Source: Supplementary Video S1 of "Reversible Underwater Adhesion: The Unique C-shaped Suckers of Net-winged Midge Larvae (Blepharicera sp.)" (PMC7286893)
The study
The authors examine the attachment organs of these stream-living larvae with light and electron microscopy, film live larvae, and use a centrifuge to test attachment to surfaces of different roughness and wettability.

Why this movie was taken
It is part of the basic description of locomotion. A live wild-collected larva (streams in Hsinchu, Taiwan) is seen from its ventral side in a single colour view. No genetic or fluorescent marker is used. The row of six dark round discs along the midline are the sucker discs, one per segment; the paper describes prolegs on the two lateral sides of these segments. Red ink is used in some of the other movies; the paper does not say what the pink-purple background here is. Such behaviour was recorded with a CCD camera on a stereomicroscope or with a digital camera; which one was used here is not stated. Frame interval and scale bar are not given; a sucker is about 195 µm in radius.

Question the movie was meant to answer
How does the larva move over a surface, and what do its individual suckers and body segments do meanwhile?

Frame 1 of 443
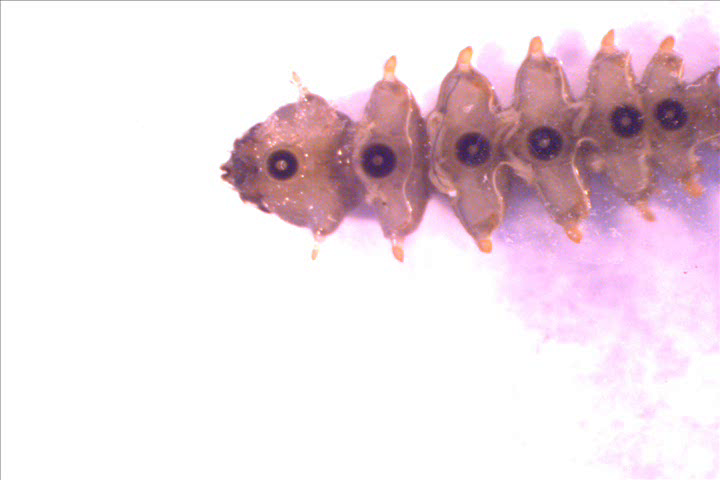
The larva's sucker row is extended, with a gentle bend across the fourth and fifth suckers, and this posture could be a pause or one moment of a step. Net-winged midge larvae graze on rocks in torrents, so they must grip hard yet release quickly. The body is built as a chain of divisions joined by narrow, flexible waists, each with one ventral midline sucker and a lateral pair of prolegs, seen here with amber tips. In related blepharicerids, a soft rimmed disc seals against the substrate while muscles pull a central piston to lower the pressure beneath it, and a V-shaped notch lets water in for release. The pale spot inside each dark disc probably marks the central opening or piston.

The movie probes how the animal divides this work: which suckers hold, which let go, and how the segments shift between anchors. All six discs face us, but they are unevenly spaced, the last two being much closer together, which suggests local shortening or tilting at that end. Those two discs and nearby prolegs also look less sharp, so they may sit at a different height. One frame cannot show which suckers are sealed, nor, with the far end cropped, securely identify the head.

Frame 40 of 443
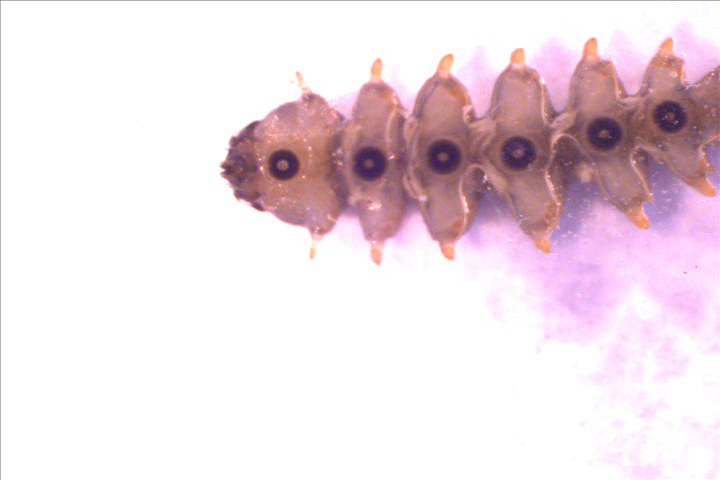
The larva is now stepping, and its suckers are moving one after another while the others hold. A wave runs from the cropped end toward the tapered end. The fifth sucker shifts first, then the fourth, then the third, and the second has begun to move, while the first and sixth stay fixed. Each completed step covers roughly 0.25–0.4 mm, scaled from the sucker radius, and brings that division's prolegs along.

Probably each sucker's seal is broken, longitudinal muscles shorten the waist ahead to draw the division up, and the disc is set down again before it resumes holding. This leaves several anchors at all times, which would suit life in a torrent. Release itself is not visible; the loss of sharpness in some moving parts only hints at lifting.

The close fifth–sixth spacing at the start now looks like mid-step crowding rather than a resting posture. The wave's direction, and the changing outline of what look like mouthparts at the tapered end, suggest that end is the head and the larva is crawling forward.

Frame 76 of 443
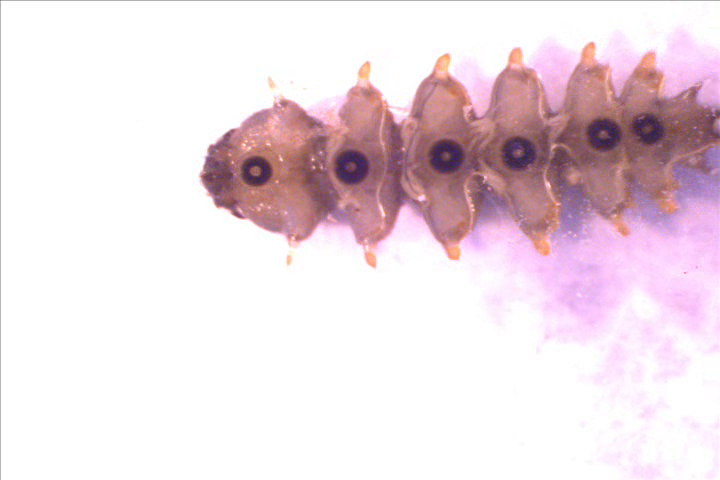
The larva finishes one forward wave and starts the next. The second sucker settles first, then the first sucker and head advance together, by roughly 0.3 mm, while the suckers behind stay anchored. Midway through, the first disc and head lose sharpness, which fits release and rapid movement, although a broken seal cannot be seen directly.

Only after the first sucker settles does the sixth move, by about 0.3 mm in total and partly sideways, crowding the stationary fifth. This nearly restores the opening posture, but the sixth has not quite settled, so one cycle lasts a little longer than 75 frames. The tail lobes now entering view further support the opposite end being the head.

The hind body wall starts earlier than its sucker. The hindmost prolegs slide about 0.13 mm forward over the planted sixth disc while the first sucker is stepping, slow briefly as that sucker settles, then advance with the sixth. In Drosophila larvae too, head and tail advance together in a piston phase before the next wave (PMC9199175), probably because the fluid-filled body shifts as a whole. One fifth-division proleg also swings forward while its disc holds, which could load the next step.

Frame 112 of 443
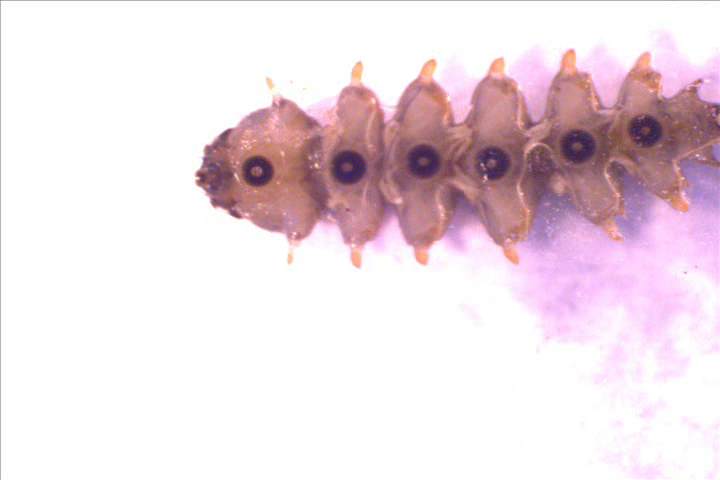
The larva sends a second forward wave along its body, passing release from one sucker to the next at a steady pace. Once the sixth has settled, the fifth sucker steps, then the fourth, then the third, which has almost finished. Each gains roughly 0.3 mm, and the handoffs come 12–13 frames apart. The fourth and third each repeat their step about 78 frames after the previous one, which fits six such turns per cycle. The sixth and first suckers stay essentially fixed, and the tight spacing travels headward from fifth–sixth to fourth–fifth, then third–fourth. This regular handoff probably reflects a motor wave passed between segmental nerve centres, as in other fly larvae (PMC3616270), though sensing of reattachment could also pace it.

The steps also correct heading: the fifth, fourth and third discs move sideways as well as forward, bringing them closer to the line of the front suckers.

The second division is now next. Its prolegs have swung forward by up to about 0.17 mm while its disc has barely shifted, supporting the idea that the body wall leads and the sucker follows.

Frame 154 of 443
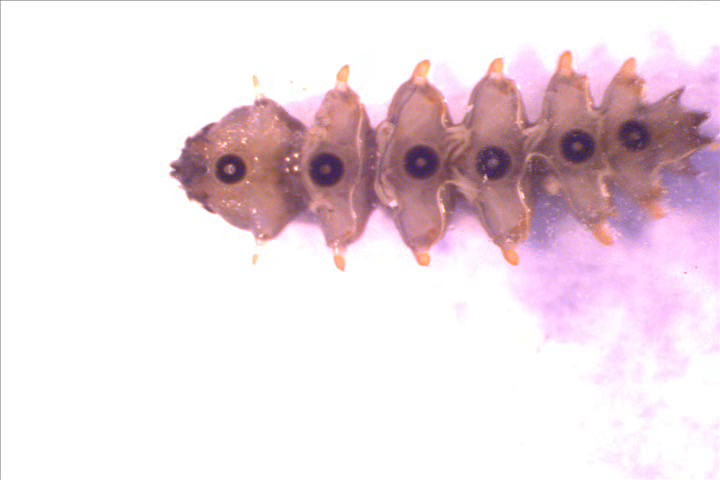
The larva completes its second forward wave and starts a third, again handing movement from second sucker to first and only then to the sixth. The second steps about 0.25 mm and settles; the first then releases and carries the head forward about 0.3 mm while the other five hold. Front disc and head blur in mid-step, consistent with lifting or speed.

The front division's lagging proleg swings about 0.12 mm forward before its disc leaves, squaring the division for its step. Probably uneven muscle shortening on the two sides turns it about its fixed sucker. The waist behind the front disc shortens as the second sucker closes up, then lengthens as the first advances, probably by muscle squeezing pressurised body fluid.

The hind body wall again moves in two stages. Its prolegs and tail slide about 0.1 mm forward while the first sucker steps, pause, then advance with the sixth, which is now caught mid-step, about 0.15 mm forward and slightly sideways. Its prolegs have gone further (about 0.2–0.3 mm), and one fifth-division proleg is moving over a stationary disc. The cycle is now about 80 frames or slightly more. With the front sucker down, the forked tip of the mouthparts tucks in and re-emerges.

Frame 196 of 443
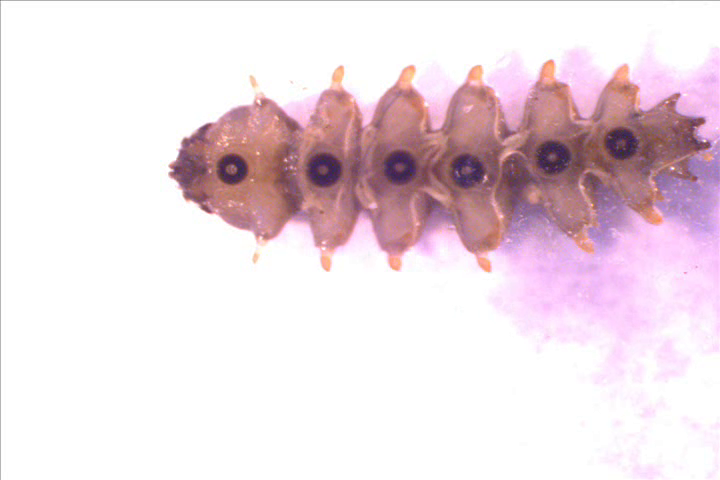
The larva carries its third wave headward, moving one sucker at a time. The sixth disc finishes its step, then the fifth and fourth follow, and the third has almost finished, while the first and second stay nearly fixed. The body wall again leads: a fifth-division proleg is well forward before its disc follows, and a fourth-division proleg has gained about 0.2 mm when its disc has moved less than half that. The second division's prolegs are now up to 0.15 mm ahead of its disc, nearly the posture seen 84 frames earlier, so the cycle is slightly longer than 80 frames.

The stretch also travels. As the fourth division closes on the still-fixed third, the spacing behind it grows by about half, from 0.7 to 1.05 mm, while the fifth disc stays put. That waist probably yields to the pull, letting the fifth anchor hold without opposing the advance. The rear discs also shift sideways, the sixth and fifth most, by about 0.1 mm, bringing the rear closer behind the head.

Meanwhile the head, over a planted first sucker, protrudes and withdraws its forked mouthpart tip roughly every 12 frames. This is much faster than the stepping cycle and could be scraping or probing of the surface; no food is seen.

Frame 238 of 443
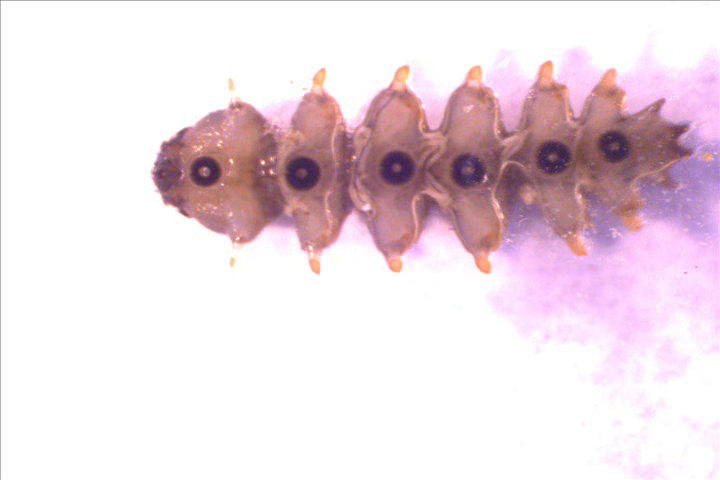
The larva completes its third wave and begins a fourth, with the second sucker stepping, then the first, and only then the sixth. After the third finishes the last of its step, the second advances about 0.25 mm and settles before the first carries the front division about 0.3 mm; the fourth and fifth discs stay planted throughout.

Before the first disc leaves, one front proleg swings forward about 0.12 mm while its partner barely moves, again pointing to uneven muscle shortening around a fixed anchor. In mid-step the highlights on this division are drawn into streaks, so speed explains much of the blur that I earlier offered as a hint of lifting.

The head reaches furthest just as the first disc leaves, then shortens by about 0.1 mm, and after the sucker settles the mouthparts look rounder. The larva has probably tucked them toward the surface, to probe or graze, though no feeding is visible.

The hind prolegs and tail creep 0.05–0.1 mm forward exactly while the first sucker steps, hesitate, then surge with the sixth: the tail lobes have now advanced about 0.2 mm, the sixth disc only about 0.08 mm. This repeats the two-stage start of earlier waves. The cycle now looks slightly longer than 84 frames.

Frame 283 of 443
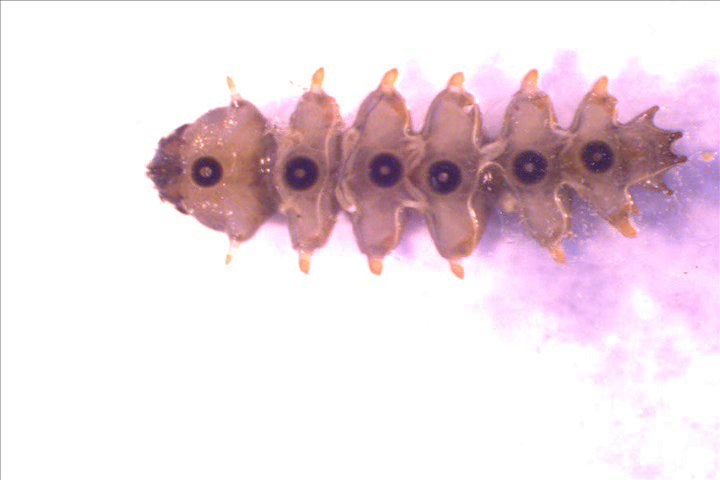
The larva carries its fourth wave from the sixth sucker to the third, with the fifth and fourth stepping in between. The fifth and fourth each gain about 0.3 mm and settle in turn. The third is caught about 0.15 mm into its step, while the first and second hold. At 196 frames the third was further through its step, so the cycle now is about 90 frames, a gradual slowing from about 80.

The fourth–fifth waist shortens to about 0.75 mm as the fifth closes up, then lengthens to about 1.0 mm as the fourth leaves. The rear steps again veer sideways, by about 0.1 mm. This pulls the tail into line, although the fourth disc now slightly overshoots the front axis.

One second-division proleg has advanced about 0.12 mm while its partner stays put, so the body wall again leads on one side.

Over the fixed first disc, the forked mouthpart tip protrudes and tucks under again about every 12 frames, a travel of nearly 0.1 mm. This beat runs at about one-eighth of the stepping period and continues whichever sucker is moving, so it probably has its own rhythm, as grazing strokes would; no material is seen being scraped up.

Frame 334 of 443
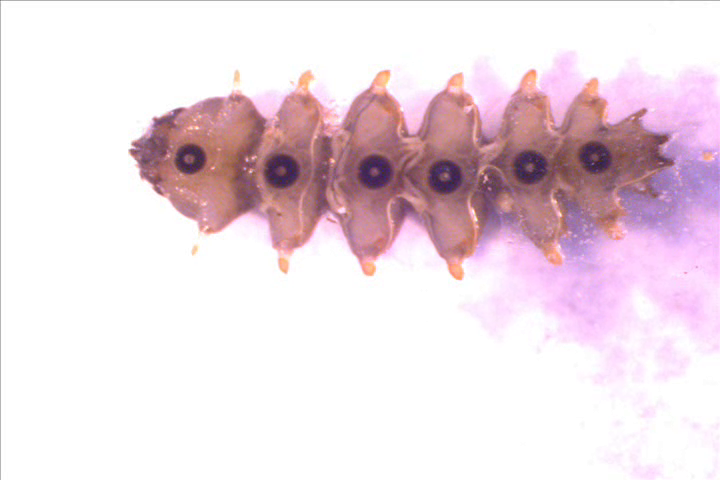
The larva finishes its fourth wave with a turn. The third sucker completes its step, the second advances about 0.2 mm and settles, and then the first moves, carrying the head about 0.2 mm forward and 0.15 mm sideways. That sideways shift is opposite to the recent drift of the rear suckers, so the larva is now changing heading rather than just bringing its tail into line.

The front division rotates by roughly 13°: one proleg swings about 0.4 mm forward while its partner slips slightly back. Stronger shortening of the longitudinal muscles on the inner side, with the second sucker as a firm base, probably bends the first waist. The first sucker would be free to steer because nothing ahead holds it, while the five behind remain planted.

Before that disc leaves, the head reaches forward about 0.05 mm, perhaps probing the new footing; mouthpart strokes continue before it, and the tip tucks in after the disc settles.

The hind prolegs and tail begin to creep forward as the front sucker steps, but by less than in earlier waves, matching the shorter front step. The lobes have now advanced about 0.13 mm while the sixth disc has barely moved, an earlier phase than at 238 frames. The cycle therefore now exceeds 96 frames, so the slowing continues.

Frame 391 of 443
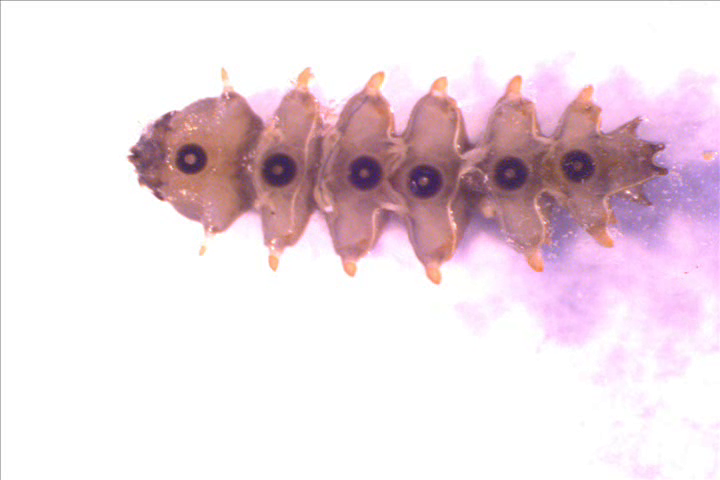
The larva carries its fifth wave from the sixth sucker through the fifth and fourth to the third, now with smaller steps spaced further apart. The rear three discs advance only about 0.2–0.25 mm, and the third is caught about 0.12 mm into its step, nearly the phase seen at 283 frames. The cycle is therefore about 106 frames, and with shorter steps the crawling speed has fallen to roughly half its early value. The sixth, fifth and fourth still complete a step in roughly the usual number of frames; it is the handoffs that lengthen, from 13 frames at the rear to over 20 before the third, whose own step is also drawn out. Caution after the turn, fatigue or a drying surface could each explain this; the frames cannot separate them.

The turn has not spread backward. The sixth and fifth discs still shift about 0.1 mm sideways, landing near the line of the footholds ahead of them, so the bow around the fourth remains. Probably each division is drawn toward its front neighbour, so the rear follows the old path.

Meanwhile the front division untwists by about 6° over its stationary sucker, one proleg moving forward and the other back, probably as the turning muscles relax. The mouthparts first stay extended, then resume tucking and protruding.

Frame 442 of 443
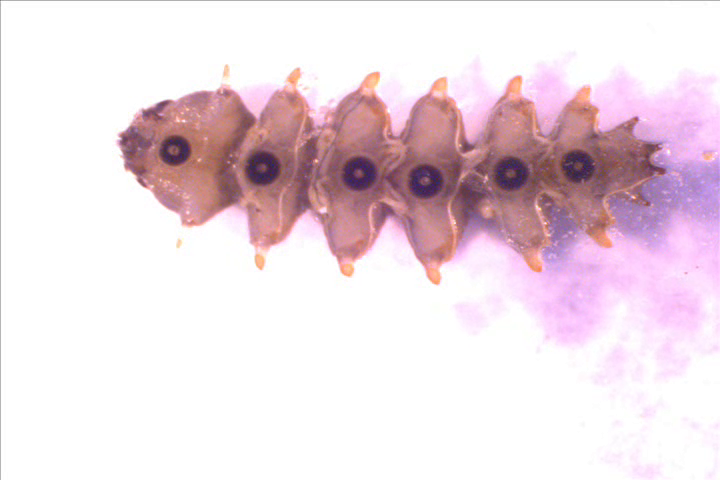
The larva finishes its fifth wave by turning again to the same side. The third sucker settles, the second advances about 0.2 mm almost straight, and the first then carries the front division about 0.2 mm forward and 0.1 mm sideways. One front proleg swings about 0.25 mm forward while its partner stays put, rotating the division by roughly 8°. The earlier untwisting therefore looks more like a reset between two turning steps than the end of the turn.

The mouthparts stay tucked while the second sucker steps. Just before the first disc leaves, the head reaches forward, then shortens by about 0.1 mm relative to the disc after the step. This recurrence strengthens the idea that it probes the next foothold, though feeding remains possible.

The first step takes about 12 frames, no longer than in earlier waves, but all six discs stay still for 6–9 frames before it and at least 6 after it, against about 3 in the first wave. The slowing thus comes largely from longer waits. In Drosophila larvae, too, slower crawling comes mostly from a longer pause between waves (PMC10409504). Here the cause could be sensory checking or secure reattachment. The hind prolegs and tail crept only about 0.03 mm during this shorter front step, and the sixth sucker has not moved. The front sucker's last cycle took about 115 frames.

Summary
The larva crawls headfirst by passing release and reattachment along six midline suckers, moving essentially one while the others hold. Each wave runs from the sixth sucker to the first. The movie opens partway through a wave, which ends before frame 76; four more end before frames 154, 238, 334 and 442. The front sucker gains about 1.3 mm overall. Probably muscles shorten the flexible waists to draw each division toward its anchored front neighbour, then body fluid pressure helps extend them as the neighbour leaves. While the first sucker steps, the hind prolegs and tail already creep forward over the planted sixth, so the two ends move together before each new wave.

Early steps are 0.3–0.35 mm and the cycle about 80 frames; by the last wave steps are about 0.2–0.25 mm and the cycle 106–115 frames, mainly because waits between steps lengthen. The rear first swings into line behind the head (frames 1–283). The front division then turns in two sideways steps (before frames 334 and 442), pivoting ahead of five holding suckers. Keeping most anchors planted would suit life in a torrent, though no strong flow is seen here.

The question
The movie answers the question partly. It shows clearly that the larva moves by a tail-to-head wave: frames 1–76 show the order, frames 76–154 and 154–238 repeat it, and later waves confirm it. Each sucker holds, makes a brief forward step of about 8–15 frames and holds again, while its division shortens, twists or swings prolegs partly independently (frames 112, 154, 334). Steering comes from the front division (frames 334 and 442).

The movie does not show how a sucker seals or releases. Viewed from below, lifting cannot be separated from fast sliding, and pressure, piston movement and the V-notch are not resolved. Whether the prolegs bear load is also unknown. Without a stated frame interval, speeds remain relative, and because the picture changes only every third frame, timings are good to about 3 frames.

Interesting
The first and sixth suckers never step together: in every cycle followed, the sixth waits for the first to settle. Yet the hind body wall does not wait. It slides 0.1 mm or so during each full front step, and less during the short last ones (frames 76, 154, 238, 442). In Drosophila larvae head and tail likewise advance together in a piston phase (PMC9199175). So front reattachment may gate release of the sixth sucker, but not the start of rear movement; a central rhythm could give the same timing. I am confident of the order, not the cause. Delaying front attachment with a rough patch while imaging contact by reflected light would test it.

Body wall and prolegs often advance before their sucker (frames 112, 154, 196). The division may preload its step, or the prolegs may add grip or sense the surface. The lead is clear; its function is uncertain. Trimming prolegs and mapping forces on a soft gel could separate these.

The head shows two movements. It reaches forward just before every front step, as if testing the foothold. In the middle of the movie (about frames 150–310) the forked mouthpart tip also beats about every 12 frames whichever sucker is moving, which resembles grazing strokes. I am confident of both movements but not their function, and fatigue or drying could also explain the slowing. Comparing clean and algal-coated surfaces, wet and drying, over longer timed recordings would help.

